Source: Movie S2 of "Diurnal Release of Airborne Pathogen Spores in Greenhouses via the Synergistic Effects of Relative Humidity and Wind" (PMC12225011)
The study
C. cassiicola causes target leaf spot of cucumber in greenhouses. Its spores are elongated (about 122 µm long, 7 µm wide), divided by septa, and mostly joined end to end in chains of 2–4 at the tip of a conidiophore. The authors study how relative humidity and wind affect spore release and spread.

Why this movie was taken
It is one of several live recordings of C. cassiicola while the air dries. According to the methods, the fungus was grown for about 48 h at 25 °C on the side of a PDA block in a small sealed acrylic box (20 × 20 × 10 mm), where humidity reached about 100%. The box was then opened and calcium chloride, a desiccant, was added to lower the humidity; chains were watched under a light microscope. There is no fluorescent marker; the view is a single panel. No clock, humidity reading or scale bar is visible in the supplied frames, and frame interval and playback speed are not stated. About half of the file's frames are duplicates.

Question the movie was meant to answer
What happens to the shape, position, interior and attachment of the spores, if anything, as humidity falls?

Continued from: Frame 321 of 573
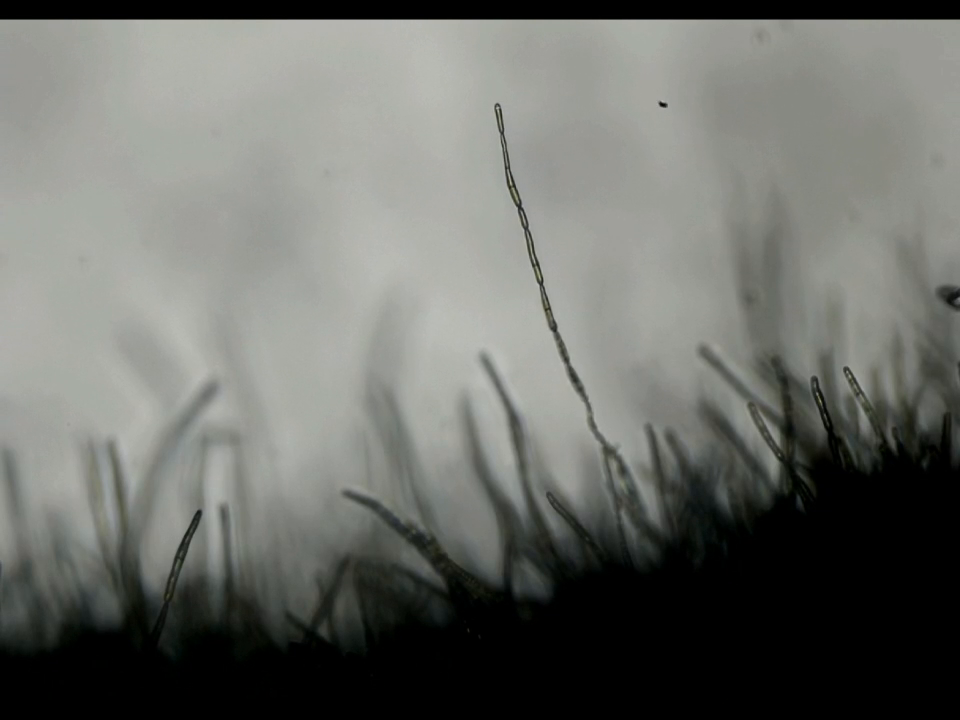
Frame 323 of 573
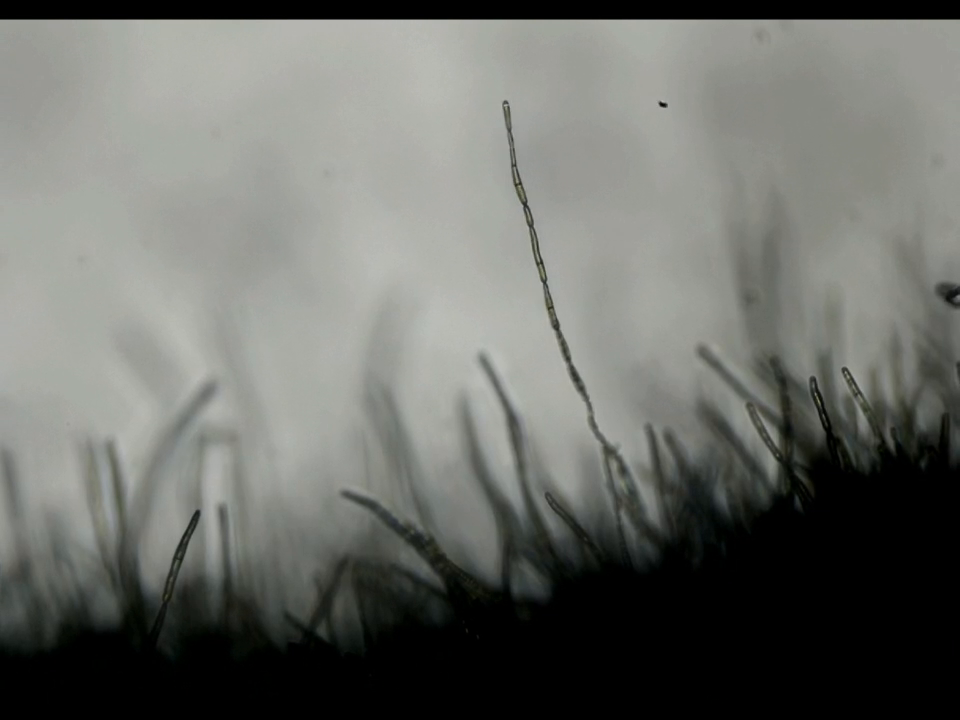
The tall chain takes an abrupt step further upright, resuming the turn that began earlier. It is almost still at first, then its tip moves by more than one conidium's width in a single frame. The displacement grows smoothly from almost nothing at the narrow basal stretch to its largest at the tip, so the turn probably arises within that stretch, somewhat lower than the bend I placed near its upper end.

The step may not be a jerk of the stalk. In the same frame all the neighbouring conidiophores shift slightly the opposite way and the chain's conidia change focus. That coincidence suggests a gap in the recording or a disturbance of the setup, so a steady turn could simply have gone unrecorded for a while. The small shared shift cannot itself account for the chain's larger, opposite turn. Sudden release of strain at a drying wall remains possible, but is not needed.

The upper conidia look duller with sharper cross-walls, which follows the refocus and is not evidence of water loss. Their outlines hold, and the chain stays joined and attached.

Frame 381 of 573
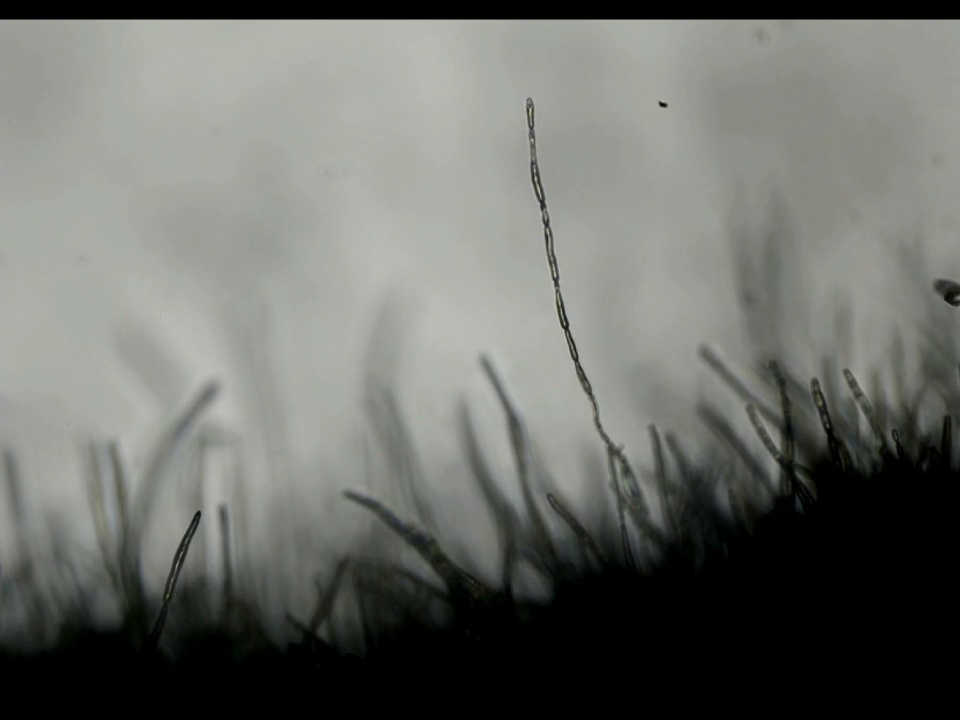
The tall chain keeps turning upright. Its tip is fastest just after the step and then slows to a nearly even drift, so this is not the start of a quick fold like the flank chain's. Displacement grows from almost nothing at the knotted base to its largest at the tip, far exceeding the small shift shared with neighbouring conidiophores. This supports a pivot in the thin basal stretch, where unequal drying could progressively bend or twist the wall.

The conidia are also starting to change shape. A short compartment in the upper chain, plump and rounded before, narrows by about a tenth and its ends draw in, and the waist farther down becomes slightly thinner. A compartment between them widens instead. Thinning in one place and broadening in another fits cells flattening and turning as turgor falls, more than even shrinkage.

Much of the change in brightness is not drying: partway through, dull interiors with crisp cross-walls switch within a few frames to dark side walls around narrow bright centres, and the sharp zone moves down the chain, following focus. The chain stays joined.

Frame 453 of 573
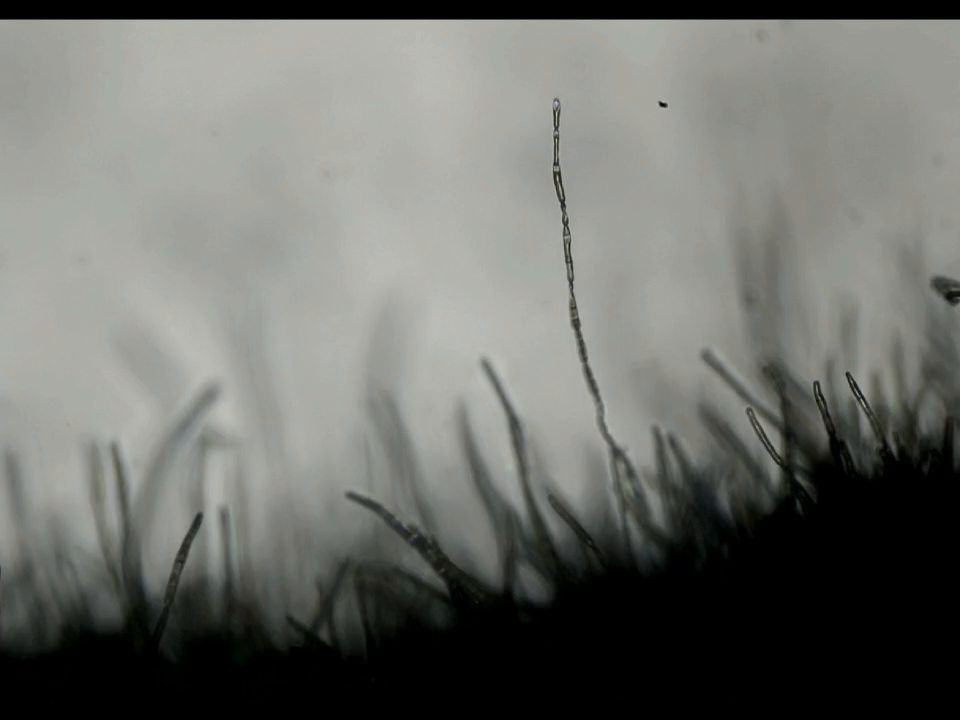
The tall chain keeps turning upright at a slow, nearly constant pace, and its uppermost conidia are now almost vertical. Its tip again travels much farther than the knotted base or the neighbouring conidiophores, so the pivot still lies in the thin basal stretch. Such a steady one-way turn fits gradual bending or twisting of a stalk wall that loses water unevenly. The chain remains joined and attached, so this strain has not yet broken a junction.

The conidia deform further, and this does not depend on appearance alone. The short upper compartment, once rounded, narrows by about another fifth and becomes a pinched bead, and the waist below the middle compartments thins by a similar amount, while some neighbouring parts keep or gain width. Both trends run through several changes of focus. Compartments are probably caving in or flattening between stiffer cross-walls as turgor falls, although twisting of flattened cells would also make some look thin and others broad.

Cross-walls and bright bands come and go abruptly, which follows focus. Beside the flank chain's elbow, the blurred body edges farther into view.

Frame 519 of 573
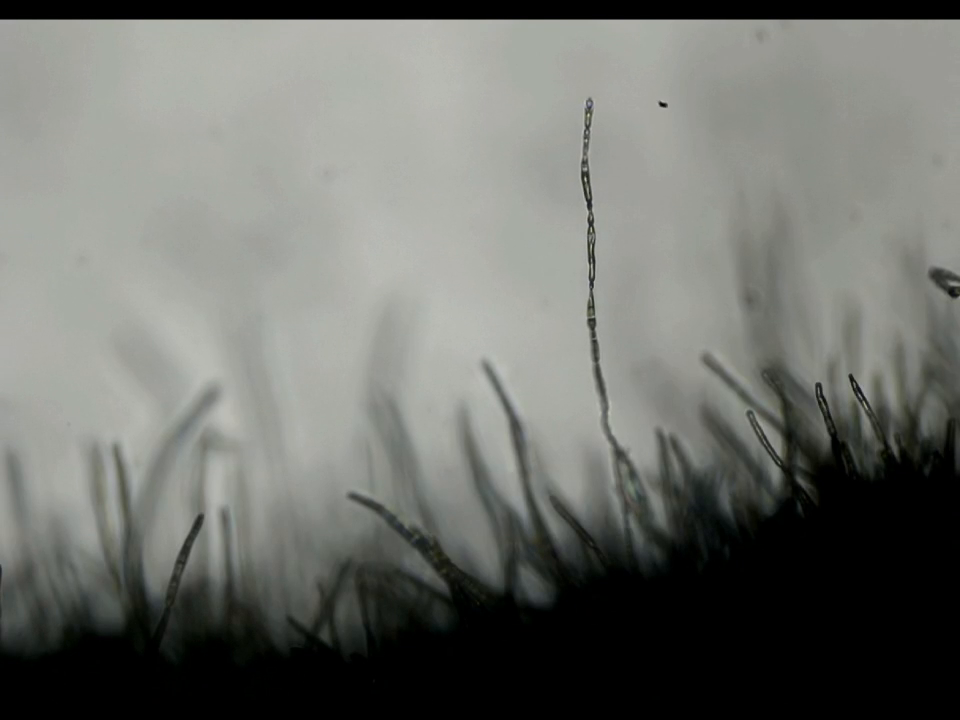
The tall chain turns faster, its tip now moving about a third quicker than before, and its uppermost conidia pass vertical and begin to lean the other way. Displacement grows almost in proportion to distance from the bend just above the knotted base, so the conidia mostly swing as one arm while the stalk bends or twists there. Passing vertical without stopping or swinging back suggests a sustained drive, probably progressive, uneven drying of the stalk wall.

The middle compartments, already pinched, become more wavy while staying in focus. The waist between them thins a little more and the part above it broadens, but the short upper compartment no longer narrows, as if its walls had already sunk as far as they readily can. This fits walls caving in between stiffer septa, with some twisting of flattened cells.

The top conidium's interior breaks into blurred beads, but it loses focus over the same interval as the tip swings on, so this cannot be read as emptying.

No junction has opened. At the far flank, a looped, out-of-focus body beside the elbow advances and grows clearer, so parts there are still moving.

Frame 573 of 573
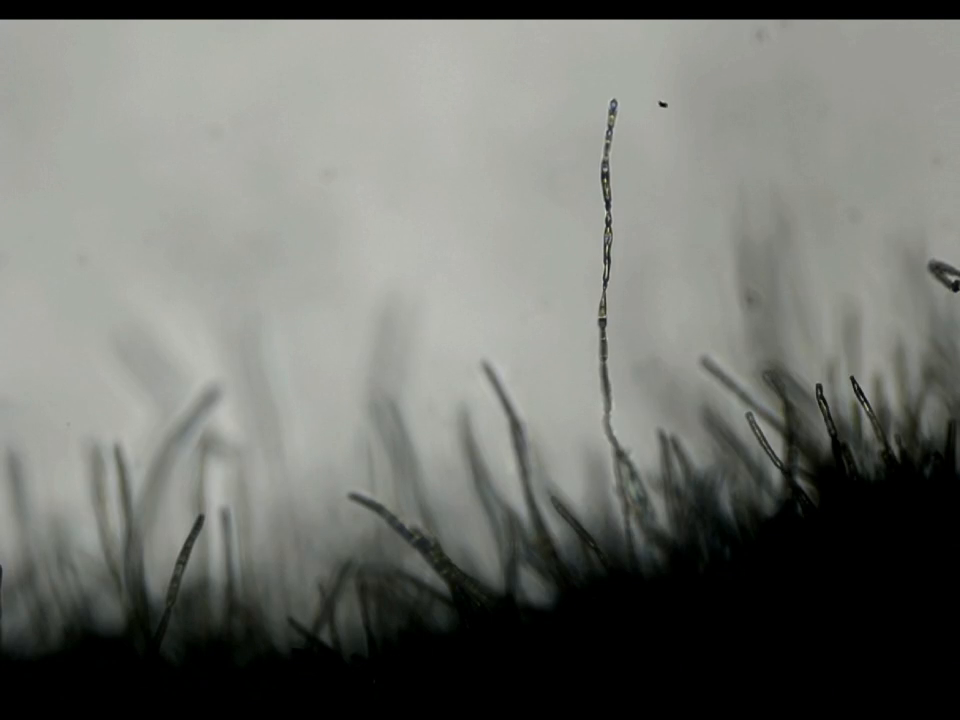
The tall chain keeps swinging past vertical at an almost constant pace to the end of the movie. Its conidia turn through similar angles while the bend above the knotted base stays nearly fixed, so the stalk there remains the likely hinge, probably bent or twisted by uneven drying. Neighbouring conidiophores barely move, and there is no quick fold like that of the flank chain.

The middle conidia now look like twisted ribbons, with pinched waists between broader parts. This fits walls sinking in between stiffer septa as turgor falls, although rotation of flattened cells may add to it. Bright spots and bands lie inside, but no round, dark-rimmed bubble is resolved; in a companion recording, bubbles look like that inside a spore that largely keeps its outline. The band between a waisted compartment and the duller one below is sharper; it may be a thick septum or a junction under strain, but both sides still move together, so it has not parted.

The chain ends deformed and reoriented but attached. The looped body by the flank elbow still shifts slightly. Drying is the likeliest common driver, but without a humidity record the movie cannot prove it.

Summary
*C. cassiicola* holds its conidia in the air on conidiophores, joined end to end by narrow junctions. As the air dries, water should leave through the walls; where a stalk or junction shrinks unevenly it would bend or twist, and the long chain magnifies that strain at its tip.

Up to frame 9 the colony only shifted together. A chain on the far flank then lifted (frames 9–57, through a brief jolt of the colony at 53–57), folded upright quickly (by 129) and left view by about 134. A blunt end sprang out beside its elbow and withdrew again (about 135–155). At 241–242 a slender structure on the low flank snapped to a new position. The tall chain's tip rocked by less than a conidium's width (about 110–241), then turned one way, through roughly 20 degrees, about a bend above its base. The turn slowed by 315, stepped at 323 as the whole view shifted and refocused, and continued to 573, its upper conidia passing vertical. Its compartments narrowed and pinched unevenly, clearly from about 381 and strongly by 453. It stayed attached.

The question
The movie answers this partly. Position is clearest: the flank chain folds (9–134) and the tall chain rocks, then swings about a basal bend (241–573), while neighbours barely move. Shape also changes: one short upper compartment loses about a third of its width, from about 7.0 to 4.5 pixels, mostly between 323 and 457 and across several focus changes, while a neighbouring part broadens. That fits walls caving in, flattening and twisting. Interiors are less certain: bright centres, bands and beads often follow focus, and no clear bubble like those in a companion recording is resolved. Attachment is kept in the tall chain: no junction parts by 573, unlike another companion recording in which a gap opens at a junction. The low-flank structure moves but is not seen to be released, and the folded flank chain's fate is hidden. Without humidity readings or a constant-humidity control, drying remains the likely cause, not a demonstrated one.

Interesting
1. The tall chain's turn is under way before its conidia deform strongly, though slight narrowing overlaps the start. The stalk may therefore act as a humidity-sensitive hinge, partly independent of conidial collapse. I am moderately sure of the order, less of the cause. Cycling humidity while tracking hinge angle and compartment width, in living and killed chains, would test whether the turn reverses and is passive.

2. Parts of the colony move in different ways: a quick fold, a slow swing, and a sudden snap to a new position, none ending in a visible release. Large movement may therefore not be enough to free a conidium; the strength of the junction may decide. High-speed imaging with a wider view and spore traps, in still air, could link snapping to detachment.

3. Within one chain, some compartments pinch while neighbours keep or gain width. Wall thickness, age or the spacing of cross-walls may set where a cell caves in, and twisting may show the flattened faces at different angles. The uneven widths are clear; the cause is not. Short conidia near the agar mostly keep their outlines, but one tip becomes pointed and focus limits that comparison. Imaging through depth during drying would separate collapse from rotation.

